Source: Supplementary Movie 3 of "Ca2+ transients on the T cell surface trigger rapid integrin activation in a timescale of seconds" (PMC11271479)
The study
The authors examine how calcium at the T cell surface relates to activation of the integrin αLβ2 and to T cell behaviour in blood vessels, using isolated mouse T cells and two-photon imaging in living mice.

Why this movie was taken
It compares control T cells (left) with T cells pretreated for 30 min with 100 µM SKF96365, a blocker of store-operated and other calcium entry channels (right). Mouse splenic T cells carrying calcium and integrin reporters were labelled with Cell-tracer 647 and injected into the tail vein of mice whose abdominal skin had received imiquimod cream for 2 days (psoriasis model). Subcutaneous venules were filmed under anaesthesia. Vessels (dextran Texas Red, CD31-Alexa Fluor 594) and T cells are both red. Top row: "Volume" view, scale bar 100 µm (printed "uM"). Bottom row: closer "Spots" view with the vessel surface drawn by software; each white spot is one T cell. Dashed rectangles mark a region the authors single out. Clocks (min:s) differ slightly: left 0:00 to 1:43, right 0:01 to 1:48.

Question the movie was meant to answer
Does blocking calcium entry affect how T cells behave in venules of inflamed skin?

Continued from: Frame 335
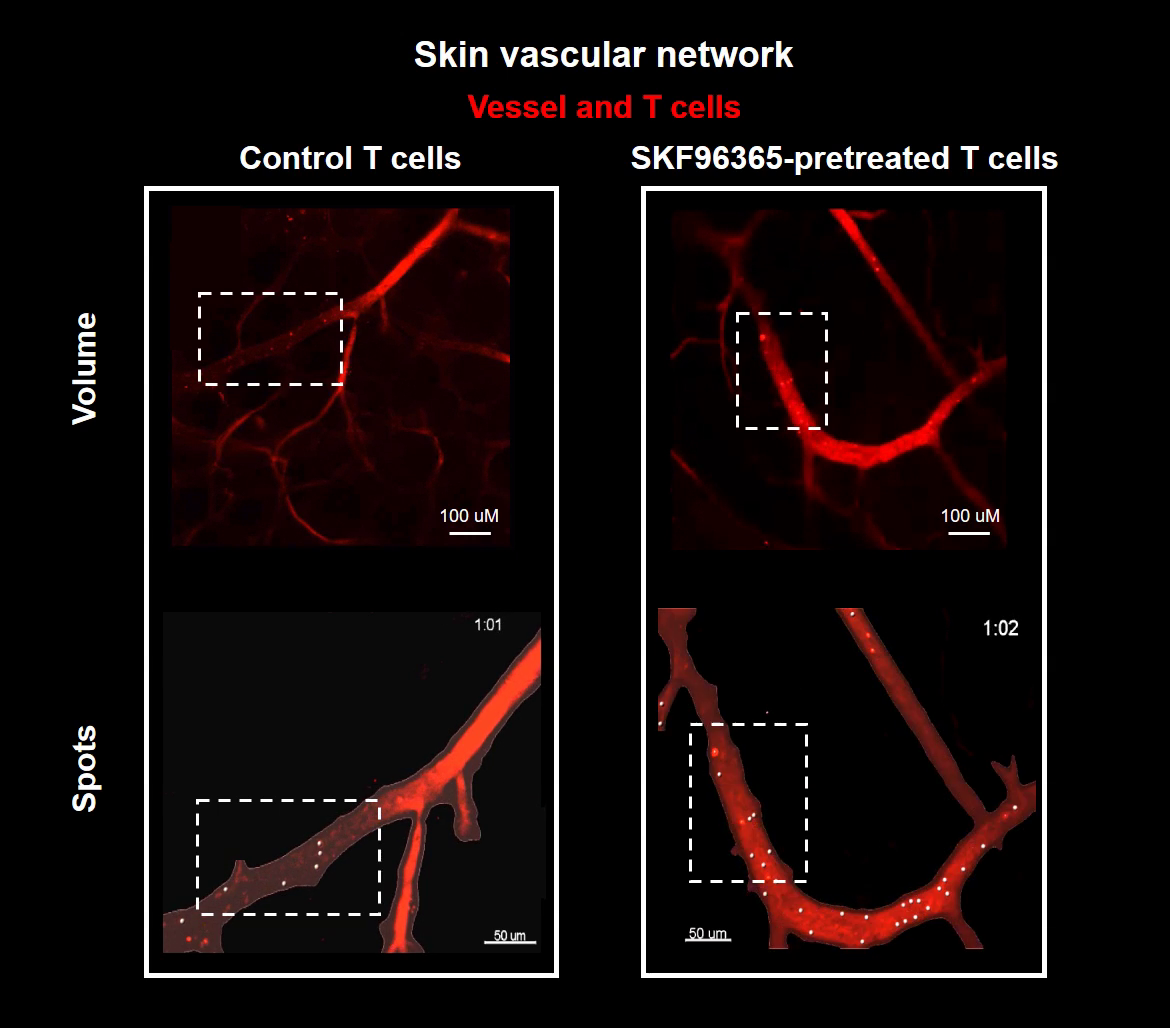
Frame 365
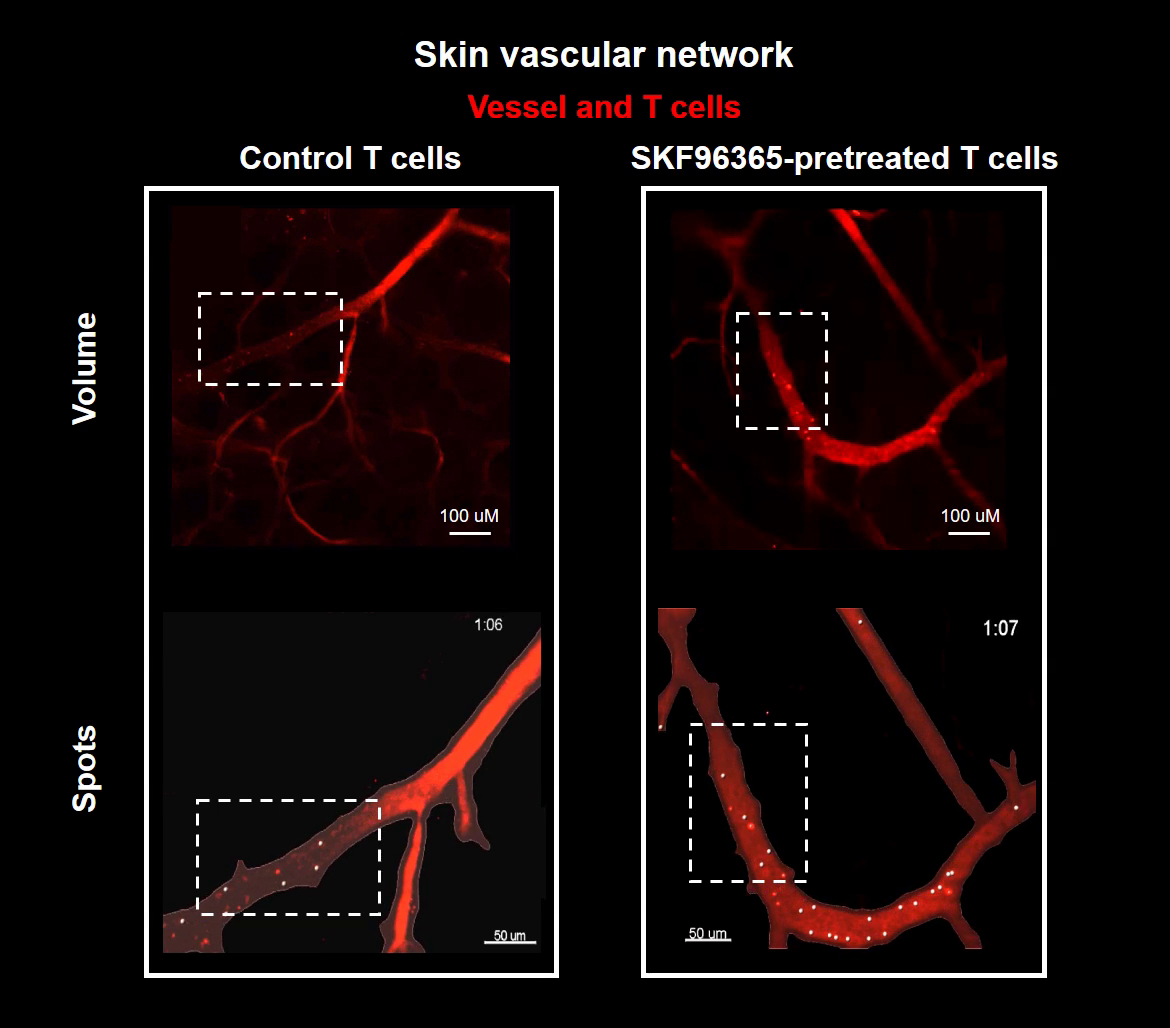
Control T cells keep their adhesion stable while others roll past. The four established cells stay at their sites, so the longest dwell is now about 66 s, well past firm arrest and still without resolvable crawling. Of the two cells marked near it at 1:01, the one on a long-occupied site is still there at 1:06. The other has rolled on down the box at about 30 µm/s, and from 1:02 a second roller follows, passing the longest-held cell at 1:04 at 25–30 µm/s. Arrest and rolling therefore coexist on the same wall. The fifth cell is marked again at 1:03 and 1:05, consistent with a held cell near the detection limit.

SKF96365-pretreated cells mostly clear with the burst. Bright cells travel up the box and leave its upper end by about 1:03, with one body just beyond it moving on by tens of micrometres, which strengthens the inferred flow from bend through box. The straight branch carries several shifting cells until 1:05, then one. The low box cell keeps its site, about 66 s, and a cell at the branch fork also holds. Some treated cells therefore arrest firmly, perhaps through residual calcium entry or calcium-independent αLβ2 binding.

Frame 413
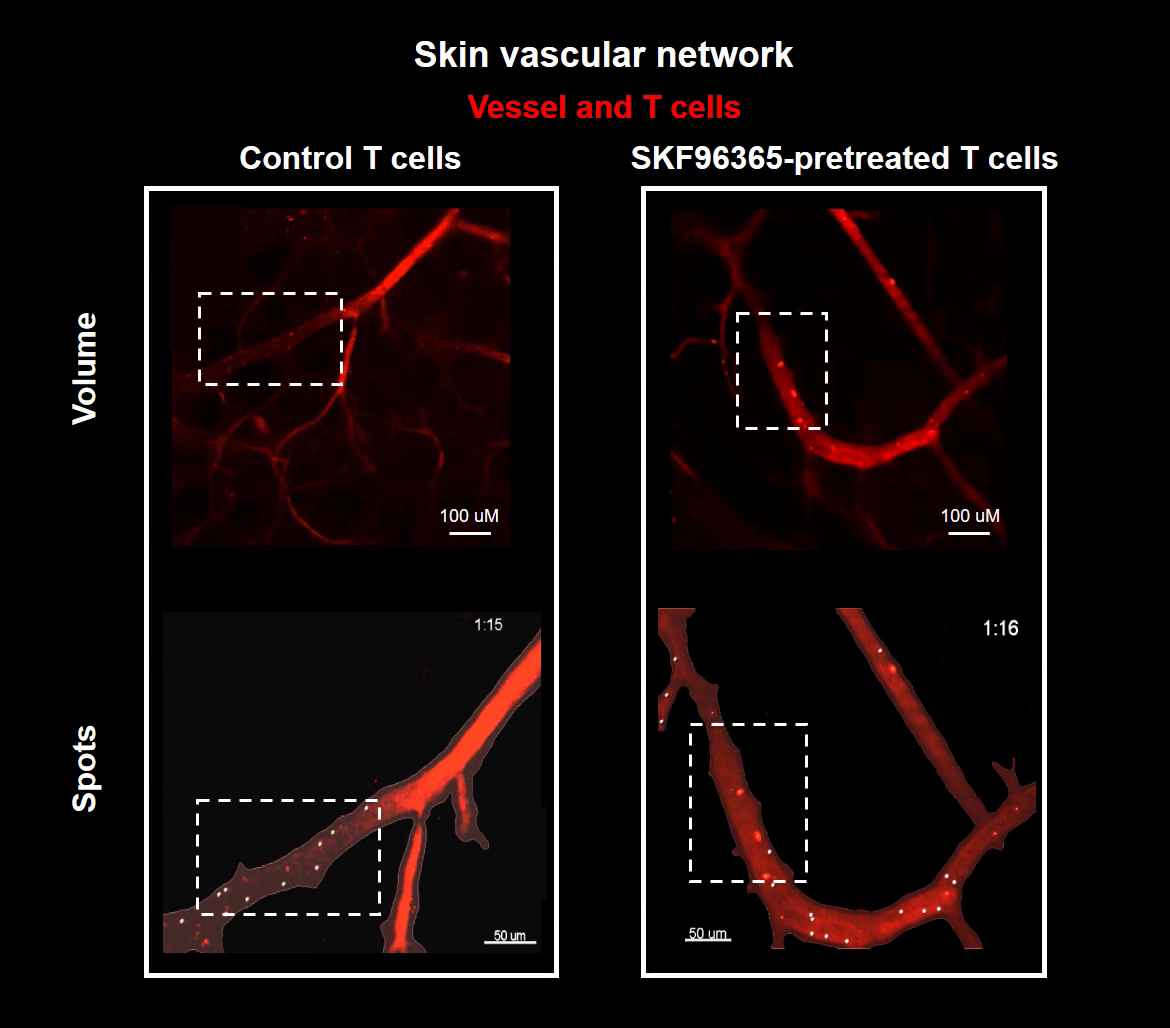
Control T cells now appear as a larger held set along the wall. The four established cells still occupy their sites, so the longest dwell reaches about 75 s, and the cell just outside the box, there since about 0:40, has passed 30 s. The cell first marked at 1:01 is also at its site. Four more cells are marked in the box, two of them within about 25 µm of the held cell farther along. Nearly all these bodies had been dimly visible at the same places and brightened smoothly over the preceding 20–50 s, so they were probably adherent before they were marked. The marked count therefore overstates the rate of new capture. A roller meanwhile crosses most of the box, slowing to about 20 µm/s by 1:10.

SKF96365-pretreated T cells receive another burst without build-up in the box. A dense group on the fork side of the bend at 1:09 spreads out by 1:12, while straight-branch cells change place every second or two. The low box cell keeps its site, about 75 s, so arrest is not abolished. Fewer held cells beside heavy traffic fits calcium entry helping arrest, perhaps by supporting αLβ2 activation, but flow or focus could also differ between these vessels.

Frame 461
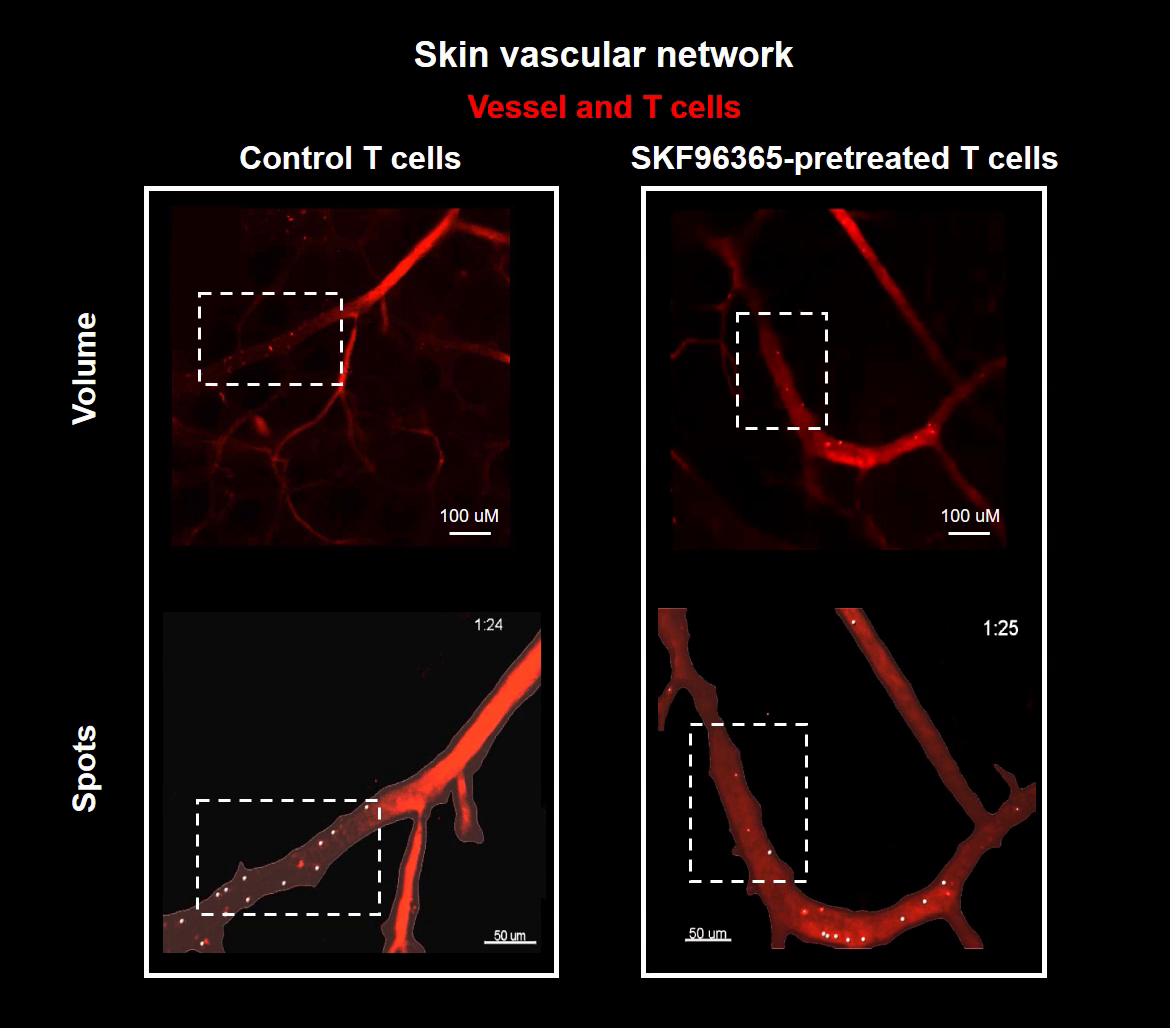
Control T cells hold firmly along the wall. All nine cells marked at 1:15 occupy the same sites at 1:24, eight in the box and one outside, and the longest-held has stayed about 84 s. One further boxed cell, marked steadily since 1:17, lies close to two held cells, so that stretch of wall retains several, perhaps where ICAM-1 is richer. Its body was dimly visible there beforehand, so once again a cell already in place has become bright enough to be marked. Another is marked outside the box. Sustained αLβ2–ICAM-1 binding would explain the near absence of release. From 1:16 a bright cell probably rolls down the box at only about 15 µm/s, slower than earlier rollers, so flow may be falling or tethering strengthening.

SKF96365-pretreated cells mostly keep passing. Bright cells run up the box and clear its top by 1:20, while the straight branch alternates between two marked cells and none. A new group gathers in the bend by 1:25. The low box cell holds at about 84 s, and two cells now hold side by side where the bend meets its side branch, so stable retention continues but is rarer in this box.

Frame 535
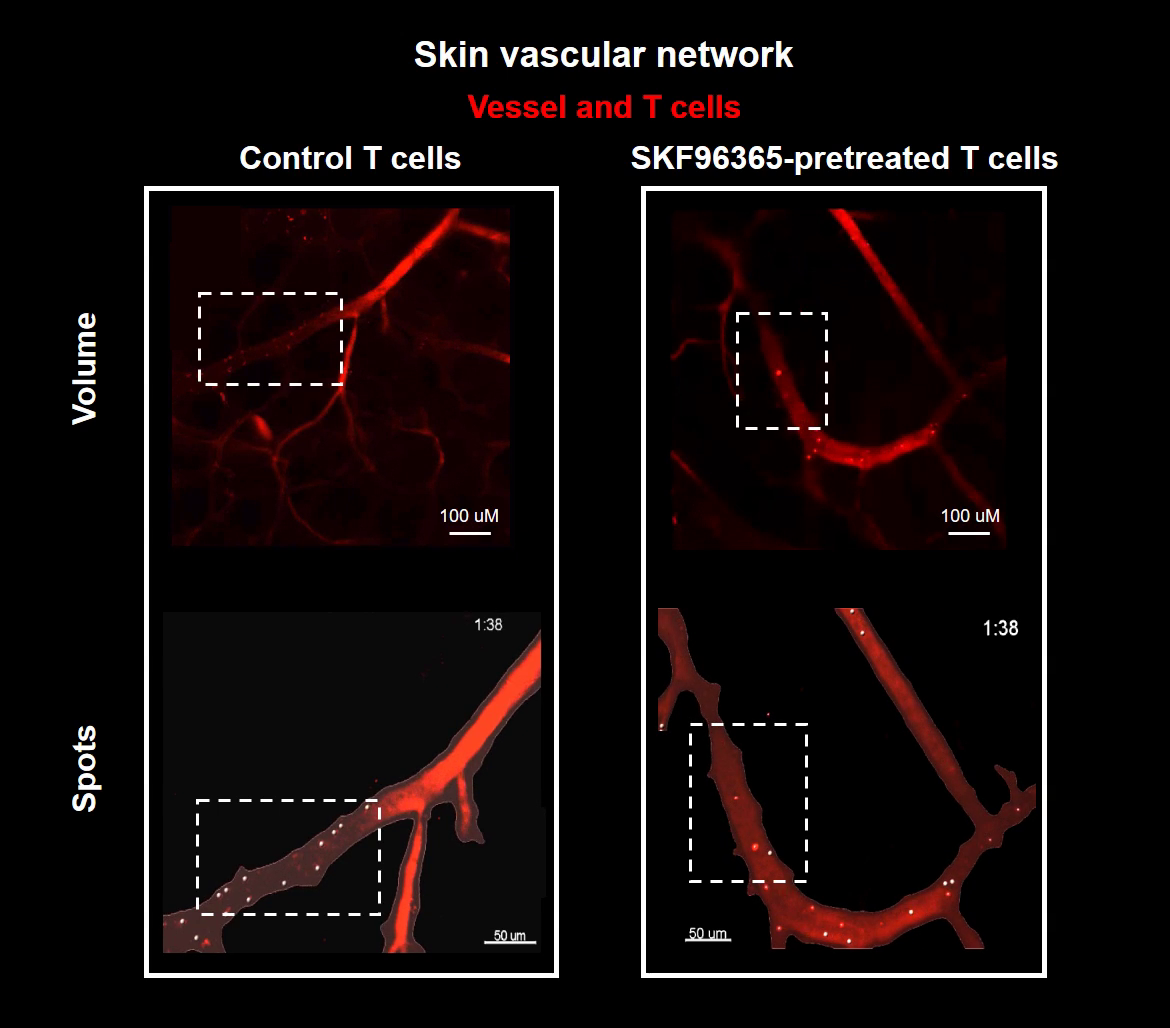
Control T cells keep almost every held cell, so adhesion is stable. All nine boxed cells seen at 1:24 still occupy their sites: the longest-held has stayed about 98 s, and several others have been marked for more than 20 s. Only one more is marked in the box, beside a held cell. Just outside, the marker appears about 8 µm from where it was, but separate dim bodies lie at the two sites, so two neighbouring cells are being detected in turn rather than one crawling. Sustained αLβ2–ICAM-1 bonding would explain such low release.

SKF96365-pretreated cells still turn over heavily, changing positions in the straight branch every couple of seconds, while the bend group thins. Yet the low box cell keeps its site, about 97 s since 0:01, and the cell where the bend meets its side branch has lasted as long. A second cell beside that junction has been visible for about 30 s, and two dim, unmarked cells near the branch fork hold for at least 11 s. Firm arrest is therefore clearly possible after blockade, perhaps through residual calcium entry, but seems less frequent. Different flow or focus could still contribute.

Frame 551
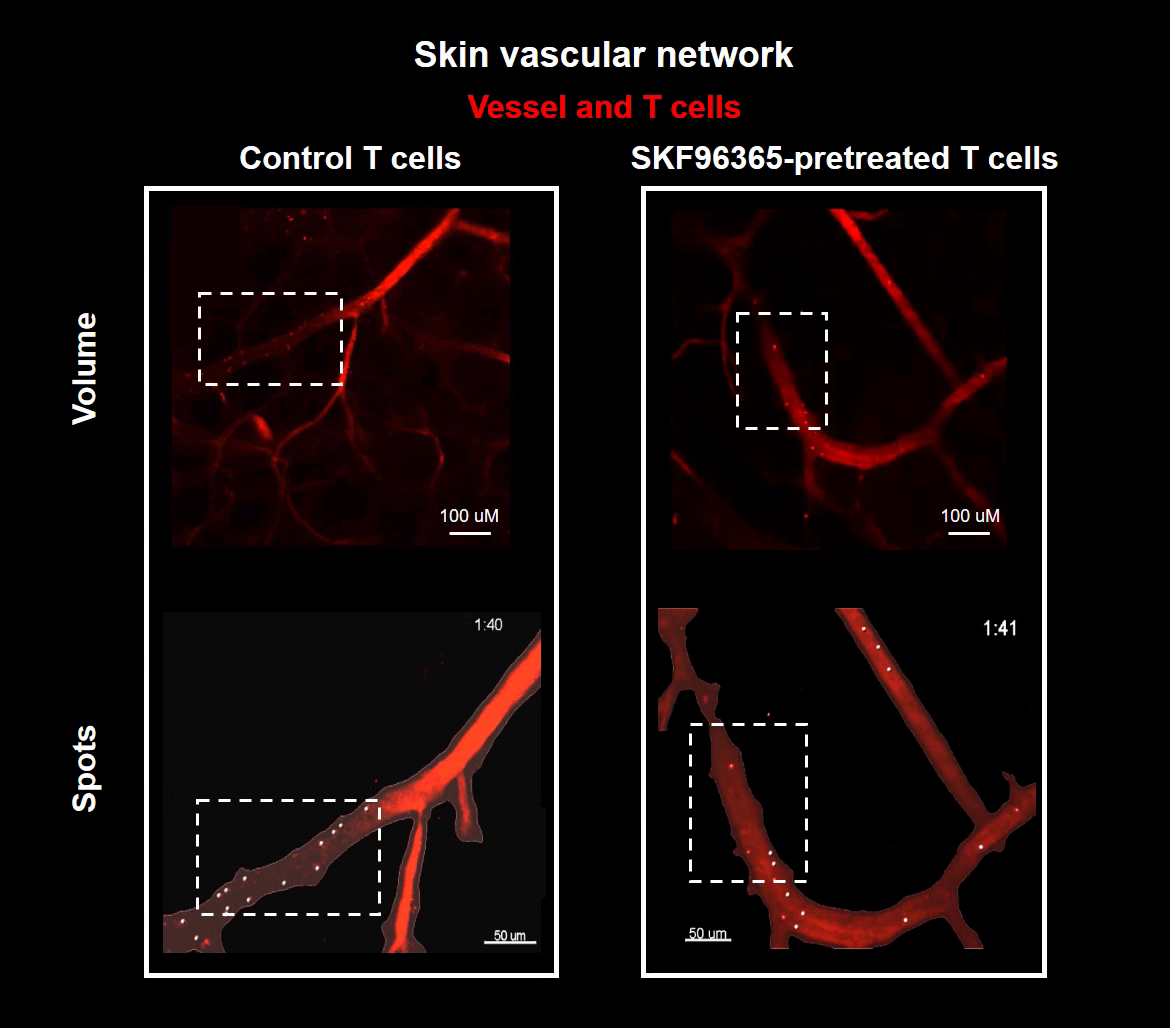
Control T cells hold their arrest with no visible release: almost every marked cell in and just outside the box keeps its site over these two seconds, so the longest stay reaches about 100 s. One further cell is marked low in the box, where a dim unmarked cell already lay, so it is newly detected rather than newly caught.

SKF96365-pretreated cells keep moving on around their few held neighbours. A large bright body shifts up the box by roughly 40 µm per second until 1:40, probably rolling or carried near the wall, and a dim body beyond the box at 1:41 may be its continuation. The low box cell is unmarked at 1:39, but its dim body stays at the wall and it is marked again by 1:40, so this is the same cell, about 100 s at one site. The pair on the fork side of the bend likewise loses its markers at 1:39 while both bodies and the longer-held cell beside them remain, then fades at 1:40–1:41 as the lighting of the limb changes. A focus or perfusion change could therefore hide held cells. Straight-branch cells rise to four before changing positions.

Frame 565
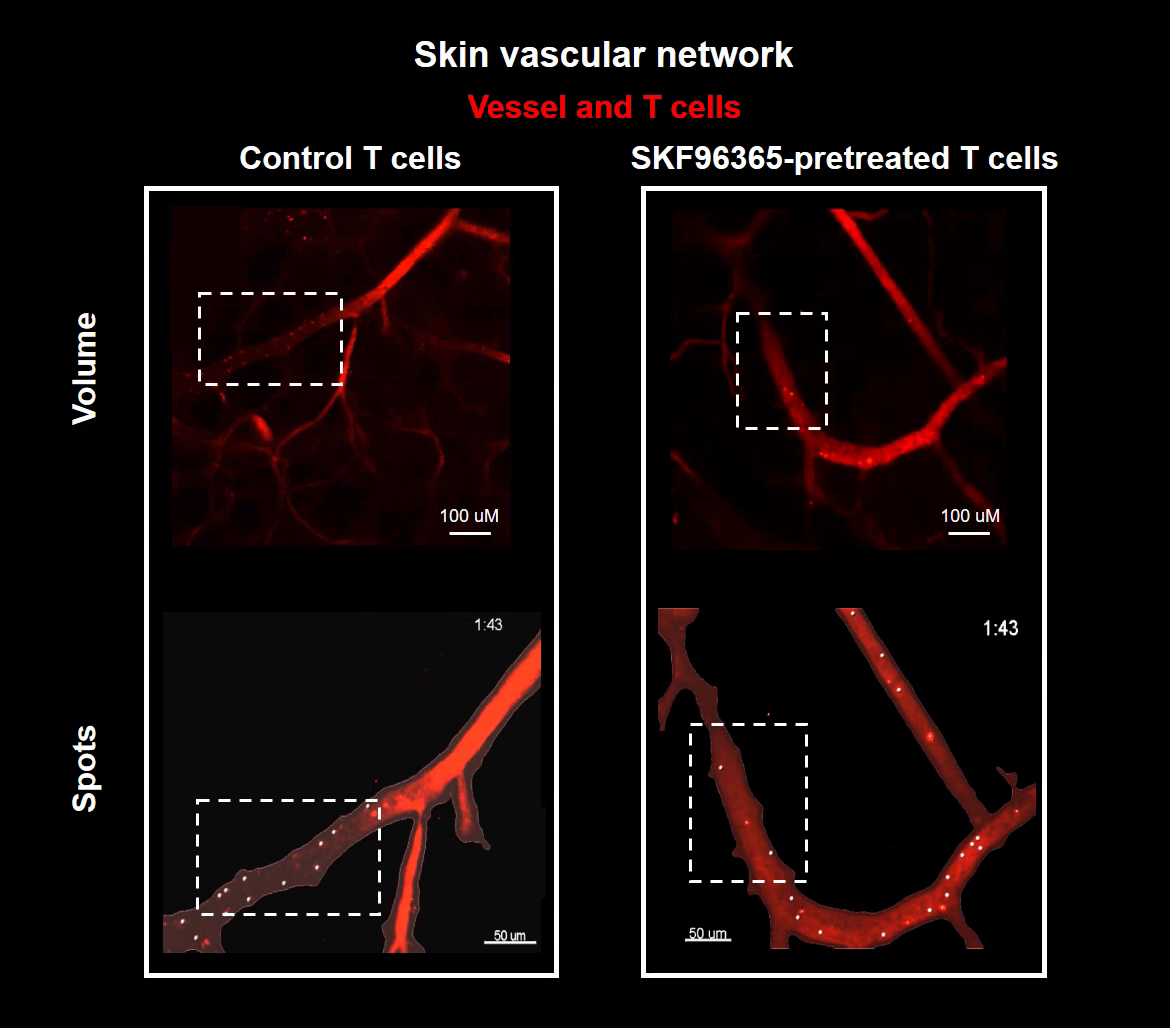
Control T cells end their recording with the held set essentially in place. Almost all keep their sites to 1:43, bringing the longest stay to about 103 s, consistent with durable αLβ2–ICAM-1 bonds. One marker near the branch junction is lost, so that cell may have detached or fallen below detection. Two others dim or lose their markers while bright bodies stay at their sites, which is not release. Unmarked bright bodies at the junction may be new arrivals.

SKF96365-pretreated T cells are carried through in another burst. Straight-branch cells appear to shift toward the fork over about two seconds, led by a large bright body that could be an aggregate. A group on the fork side of the bend at 1:42 disperses by 1:43, while about six cells appear along the sloping limb behind it, probably the next arrivals. Three mid-box cells at 1:42 also leave their positions. The low box cell stays at its wall site, about 102 s, and the long-used site where the bend meets its side branch is marked again at 1:42–1:43. Firm arrest therefore survives blockade in a few cells. Reduced calcium entry plausibly limits how many arrest, but differing flow remains an alternative.

